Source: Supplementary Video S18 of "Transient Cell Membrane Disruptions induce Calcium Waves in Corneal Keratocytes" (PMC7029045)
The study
The authors use a multiphoton laser to make a small membrane disruption in a single corneal stromal cell, from human or mouse, and image calcium in that cell and the others in the field, under drugs that block different calcium sources or signalling routes.

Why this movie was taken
It is one of a set testing ion channels, gap junctions and ATP in cultured primary human corneal stromal cells. Here the cells are in DMEM with AMTB (10 µM, 30 min), a selective TRPM8 channel antagonist; the control is DMEM alone. Cells are loaded with the calcium dye Cal-520-AM (green, brighter when calcium rises). The small red circle marks the laser target on the source cell; the targeted region was 9 µm across (820 nm, one full-power pulse). Single panel, 20x objective, 50 scans at 1 scan per second, about 50 s. No clock or scale bar is visible; the exact moment of the pulse is not stated.

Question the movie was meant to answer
With TRPM8 blocked, does calcium change in the wounded cell or in other cells of the field, and if so when and where?

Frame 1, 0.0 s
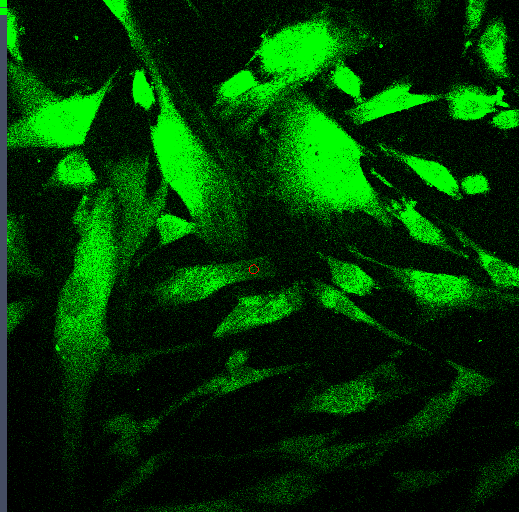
These are primary human corneal stromal cells, the keratocyte lineage that maintains the collagen of the cornea, spread in culture as spindle-shaped and broader cells whose processes approach or overlap one another. A resting cell holds cytosolic calcium near 100 nM against millimolar calcium outside, using membrane and ER pumps. A membrane tear should therefore let calcium rush in, and in other cells this influx triggers resealing. The signal can be amplified by ER stores or calcium-permeable channels, and passed on through gap junctions or through released ATP acting on purinergic receptors. TRPM8, a calcium-permeable cation channel best known as a cold and menthol sensor, is one candidate route. AMTB should block it here, so any response that remains does not depend strongly on TRPM8, if the block is complete.

The cells look like a pre-wound baseline: the source cell has modest Cal-520 signal in its body and less in the thin process under the target, with no local flare there. Several cells farther from the target, toward the upper field, are already at or near saturation. Uneven dye loading, cell thickness or raised resting calcium could each explain this, and further rises in those cells would be hidden. The dimmer source cell and its close neighbours can still report an increase.

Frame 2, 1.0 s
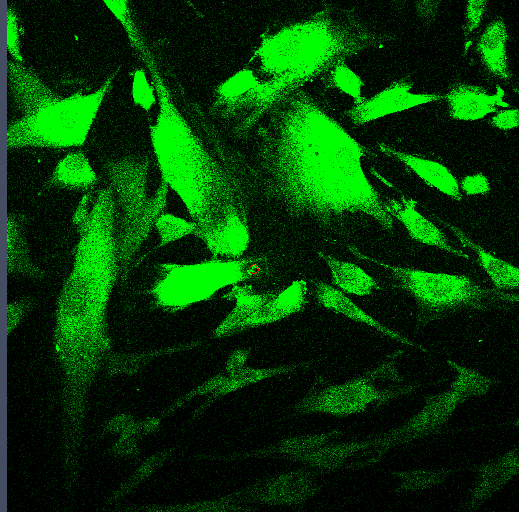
The laser pulse has now opened the source cell: Cal-520 in its body jumps from modest to saturated within one scan, as expected if calcium pours through the tear down its steep gradient, perhaps with ER release adding to it. TRPM8 is therefore not strictly required for this rise, if AMTB blocks it fully. The targeted process brightens only modestly, mainly next to the body, and a sharp edge separates the two; dye bleached by the pulse or leaking out could hide a larger rise there. A compact bright ring at the target is probably laser-altered material, so it need not report calcium.

Two neighbours respond almost as fast, and only in part. The cell above brightens in its end facing the wound. The cell below rises at two separate places: weakly at the corner nearest the wound, and to saturation at its outer end, roughly 40 µm from the target but close to the tip of the targeted process; its middle and pointed tail change little. This suggests a local stimulus from the wound, such as diffusing ATP, or a pressure transient or damage from the pulse itself; gap-junction entry at unseen contacts remains possible. More distant cells show no clear rise yet.

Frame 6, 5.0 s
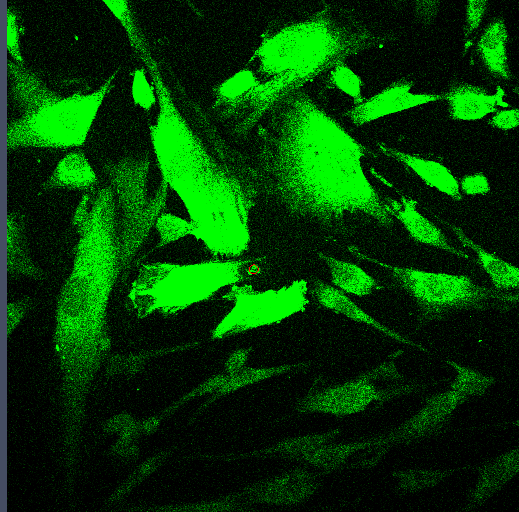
Calcium now sweeps through the two neighbours as intracellular waves. In the upper cell the front climbs from the wound-facing tip and merges with the already bright body by 4–5 s. In the lower neighbour two fronts, one from the corner nearest the wound and one from the outer end, meet along a straight dark seam at about 3–4 s; the pointed tail brightens last, by 5 s or just after. The seam suggests that this neighbour is really two overlapping cells, a wedge with the pointed tail and a broader outer cell, each triggered separately. If the circle spans 9 µm, the fronts move at roughly 8–12 µm/s, within the 9–23 µm/s reported for calcium waves in cultured astrocytes (PMC5640625). A local trigger, perhaps ATP, followed by ER release is my best guess; this movie does not test it, and wound damage could still have started the waves.

The source cell's body stays saturated, and its thin margin opposite the wound brightens by about 3 s, as the rise crosses the cell. The targeted process slips back to about its pre-wound signal. The small cell touching the upper neighbour and the cells farther out show no clear rise, so the signal has not visibly relayed onward. With AMTB present, spread within these neighbours evidently does not require TRPM8, assuming full block.

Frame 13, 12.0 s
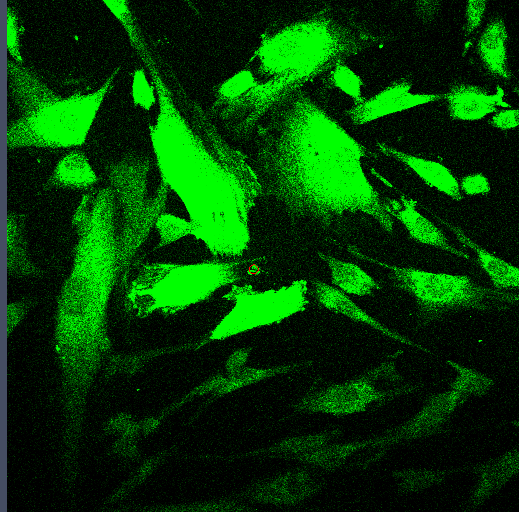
The source cell is losing Cal-520 signal from its wounded side, while its two neighbours hold their calcium high. From about 5 s the saturated part of the source cell's body draws back from the target, leaving a graded edge, and the far margin changes much less. The targeted process next to it now falls below its pre-wound level. A cell returning to resting calcium should not go below its own baseline, so dye loss through a tear not yet sealed, dye spreading away, or cytoplasm pulling back fits better there than pumping alone; local calcium clearance could still contribute in the body.

In the upper neighbour the wave keeps travelling away from the wound, at a similar pace, up through the body. It reaches the streaked fringe along the flank away from the source cell between 7 and 12 s, probably a thin lamella, although an overlapping cell could lie there. The lower neighbour stays saturated, and its far tail becomes visible as a thin process.

The small cell touching the upper neighbour and most dimmer distant cells show no clear rise. The cell just beyond the lower neighbour's outer end brightens by only about 15%, a possible weak response, so 11 s after wounding there is still no clear relay under AMTB.

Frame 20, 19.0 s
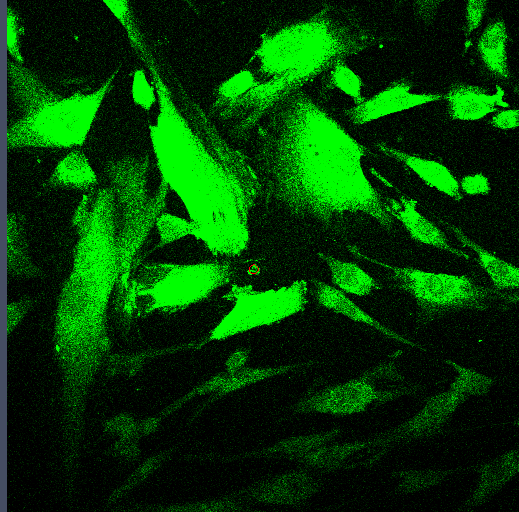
Calcium now probably rises in a third cell, the first sign of delayed spread under AMTB. This dim, elongated cell runs between the upper neighbour and the large cell beyond it, and its tail meets the source cell's far margin. Cal-520 strengthens at the tail from about 13–16 s, and by 19 s a patch there is near saturation while the lower half has brightened in a graded way. Entry from the source cell through gap junctions fits this polarity. ATP diffusing roughly 120 µm would also fit the delay, although the closer small cell stays unchanged, so sensitivity would have to differ. The source margin overlaps the tail, so some of the patch may belong to the source cell. The facing flank of the large cell may just be starting to brighten, although overlap with the third cell could cause this.

The source cell keeps dimming, now at both ends. Its wounded end has fallen below its pre-wound signal, which points to dye loss or retraction there, while the milder loss at the far margin could be calcium clearance. Recovery is starting in the first responders: the upper neighbour's outer flank and fringe begin to desaturate, and the lower neighbour's outer end, its first part to saturate, dims from about 16–18 s, perhaps through pumping. More distant cells show no clear rise.

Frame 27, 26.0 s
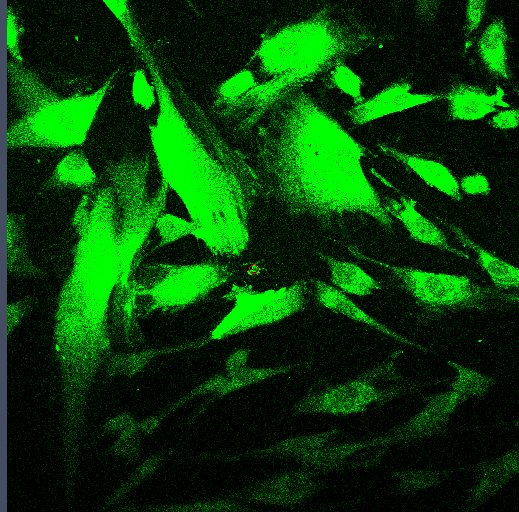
Calcium now spreads beyond the third cell to the large cell on its far side, so there is a delayed outward spread with TRPM8 antagonised. In the third cell, Cal-520 climbs through the lower half toward the middle at roughly 6 µm/s while the tail stays bright, so the rise travels away from the source. The large cell's flank facing the third cell brightens steadily from about 19–20 s, only a few seconds after the adjoining part of the third cell, and by 26 s the middle of its body is saturated while its ends stay dimmer. That order fits cell-to-cell relay through gap junctions or regenerated ATP release. Simple ATP diffusion over roughly 130 µm would also take tens of seconds, so timing alone cannot separate them.

The first responders are recovering: the upper neighbour's wound-facing end and outer flank lose saturation, and the lower neighbour's outer end falls farthest, followed by its lower edge, probably through calcium pumping. The wedge of the lower neighbour next to the wound stays saturated. The source cell keeps dimming, by clearance, dye loss or both. The small cell beside the upper neighbour still shows no clear rise, nor do most of the more distant cells.

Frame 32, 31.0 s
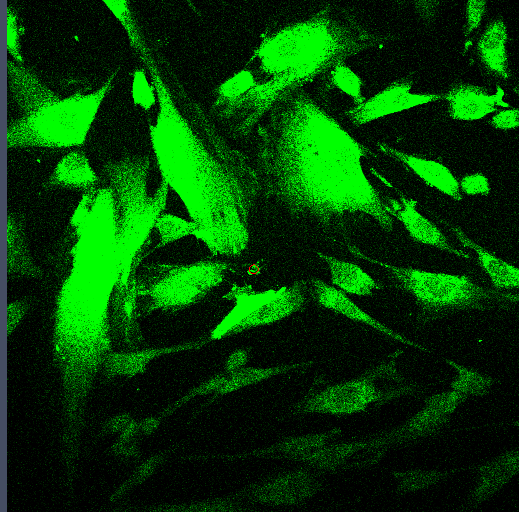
Calcium now fills the body of the large fourth cell and reaches a probable fifth cell, so the delayed outward spread goes on with TRPM8 antagonised. Cal-520 saturation extends from the fourth cell's mid-body toward both ends and across to the outer flank between 27 and 31 s, and the small lobe on that flank brightens too. Spread in both directions from the side facing the third cell suggests a regenerative wave, probably ER release. The third cell also strengthens toward its upper end, so its own rise is still travelling away from the source.

The probable fifth cell is dim, lies against the fourth cell's lower flank and sends a thin process toward the lower neighbour's pointed end. Its signal more than doubles from about 26 s, first in the part beneath the third cell's tail, and then moves along the process toward the lower neighbour. That direction rules against a rise arriving from the lower neighbour and favours relay from the third or fourth cell, although it could be a thin extension of the fourth.

The first responders keep recovering. The upper neighbour's wound-facing end desaturates further and its streaked fringe fades. In the lower neighbour the outer part is near its pre-wound level at the tip, while the wedge stays saturated along the wound-facing edge and pointed end. The source cell still dims a little, and the small cell and most distant cells show no clear rise.

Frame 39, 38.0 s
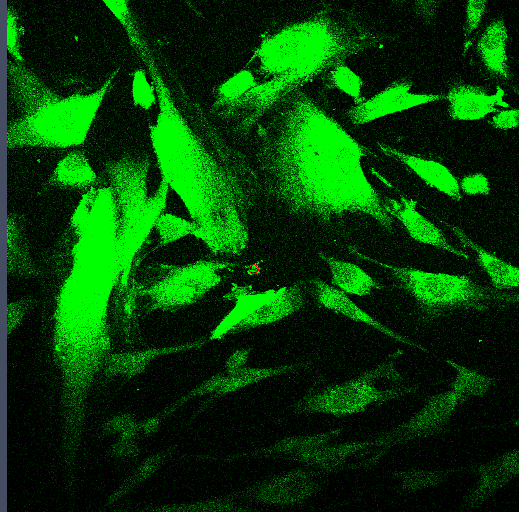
Calcium spread has stalled: no further cell is clearly recruited under AMTB, and the probable fifth cell already fades after a peak at about 32–34 s. The fourth cell's body stays saturated, and the bright zone only creeps a little farther into its lower tail, far slower than the waves in the first neighbours. The rise may be reaching a thinner region by diffusion, or release there may be weak. The third cell still gains signal toward its upper end and stays bright in the middle, while its tail dims from about 35 s, so its outward-moving rise is beginning to leave the end nearest the source cell.

Nearer the wound, recovery continues: the upper neighbour's wound-facing end grows more graded and the source cell dims slightly at first, then nearly levels. The lower neighbour changes little, remaining saturated along its wound-facing edge and pointed end. The near-to-far order within the third cell, and roughly between cells, fits calcium clearance following the order of activation, although dye loss may still contribute in the source cell. Saturation still hides any decline in the fourth cell's body.

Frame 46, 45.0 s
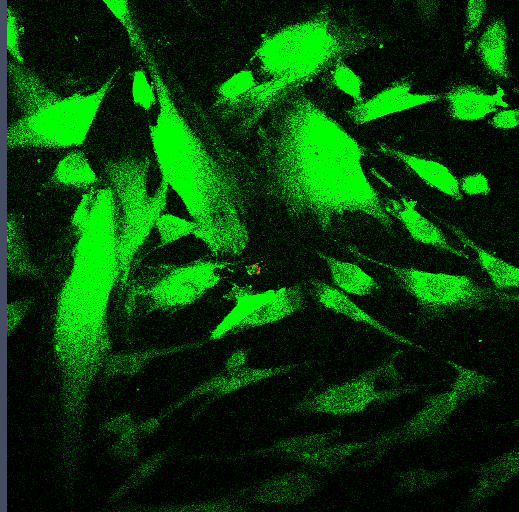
The outward calcium signal is now ending: the third, fourth and probable fifth cells, the last to respond, are recovering, and no further cell is clearly recruited under AMTB. In the third cell, Cal-520 fades fastest at the tail and next through the middle, with the upper part following. In the fourth cell, the saturated zone thins along the body's edges and lower half, mostly after 42 s, leaving a saturated core. Its mid-body saturated from about 26 s, so its decline starts some 15–20 s later, roughly the lag seen in the upper neighbour. A similar lag in both suggests each cell runs its own transient, with release stopping and calcium pumps taking over, although saturation hides the true peaks. The fifth cell has lost most of its rise. Cells that never responded hold their signal, so bleaching explains little of this dimming.

In the upper neighbour, the desaturated region extends farther up from its wound-facing end. The source cell is nearly level and looks mottled, while the lower neighbour's wedge stays saturated along its wound-facing edge, so its calcium clearance is slower there or entry continues. The small cell remains unchanged.

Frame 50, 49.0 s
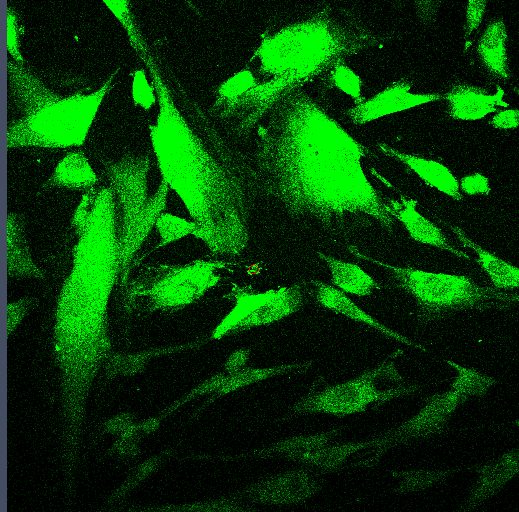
Calcium clearance now dominates in the late responders. The fourth cell's saturated core shrinks steadily, with Cal-520 turning graded through the lower half and along the edges, and the third cell fades further through its middle and upper parts. The probable fifth cell is approaching its starting level. Pumping into the ER and out of the cell probably now exceeds release in all three. No further cell is clearly recruited, though already saturated cells could hide a response.

The source cell's core holds level, still above its pre-wound signal, so severe ongoing dye leakage looks less likely; the tear may have resealed, but this movie does not show that directly. The wounded end stays far below its pre-wound signal. The upper neighbour changes little, and the lower neighbour's wedge keeps its high signal on the wound-facing side. Unresponsive cells in the lower field gain slightly too, so a small focus shift could explain any slight brightening.

Over about 50 s under AMTB, the wounded cell, the upper and lower neighbours and, later, a third, a fourth and probably a fifth cell responded. TRPM8 is therefore not strictly required, if fully blocked; partial reduction needs replicate comparison with the DMEM control.

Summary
A membrane tear exposes a stromal cell to millimolar external calcium, and the signal can then reach neighbours through junctions or released messengers. With AMTB present, the source cell saturated within one scan of the pulse (by 1 s). The upper neighbour began rising at its wound-facing end; the lower neighbour, probably two overlapping cells, began at its nearest corner and, more strongly, its outer end. Waves of roughly 10 µm/s, probably ER release, filled most of both by about 5 s. From about 5 s the source cell lost Cal-520 from its wounded side, eventually below the pre-wound level, which points to dye loss or retraction. A slower phase followed. An elongated third cell began rising at its source-side tail from about 13–16 s, and a large fourth cell along the facing flank from about 20 s, filling by 31 s. A dim fifth cell, or an extension of the fourth, rose from about 26 s and peaked at 32–34 s. Spread then stopped. Recovery broadly followed activation: the lower neighbour's outer end from 16–18 s, the upper neighbour from about 19 s, the third cell's tail from 35 s, the fourth mostly after 42 s.

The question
Yes: calcium rises in the wounded cell and in other cells with TRPM8 antagonised. The source and parts of two neighbours respond by 1 s, the neighbours mostly fill by 5 s, and the third, fourth and probable fifth cells join from about 13–16, 20 and 26 s. All three are fading by 49 s. Cells saturated at baseline could hide responses. The same AMTB dose blocked a TRPM8 agonist response in a human keratocyte line (PMC6262029), so a strong block is plausible, though unproven here. The companion DMEM movie shows the same pattern, a near-immediate source and neighbour response with later recruitment, so no large TRPM8 contribution is evident; one movie of each cannot exclude a partial one. This movie cannot separate ATP from gap junctions. In single companion movies the response stays close to the wound with apyrase but spreads to several cells with 18α-GA, which favours ATP, although the fields differ.

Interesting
First, late spread is selective. The third, fourth and probable fifth cells respond, whereas the closer small cell touching the upper neighbour does not clearly respond, and the cell beyond the lower neighbour's outer end gains only about 15%. This suggests coupling or receptor differences rather than uniform ATP diffusion. Moderately sure, because the small cell is partly saturated; test with dye-transfer mapping, apyrase and gap-junction blockers in the same field.

Second, the lower neighbour recovers in two parts divided by a fixed straight seam. Its outer tip returns to the pre-wound level by about 31 s, while the wedge next to the wound stays high to the end. Two overlapping cells, the wedge with sustained entry, damage or more dye, would explain this. Moderately sure of two cells, unsure why they differ; test with a membrane marker, ratiometric imaging and calcium-free medium.

Third, the targeted process brightens briefly, then falls below its pre-wound signal, while the source core levels from about 35 s. Bleaching by the pulse alone would not give that delayed loss, so dye escape or retraction before resealing is more likely. Moderate confidence; test with a membrane marker, FM dye entry and longer imaging.

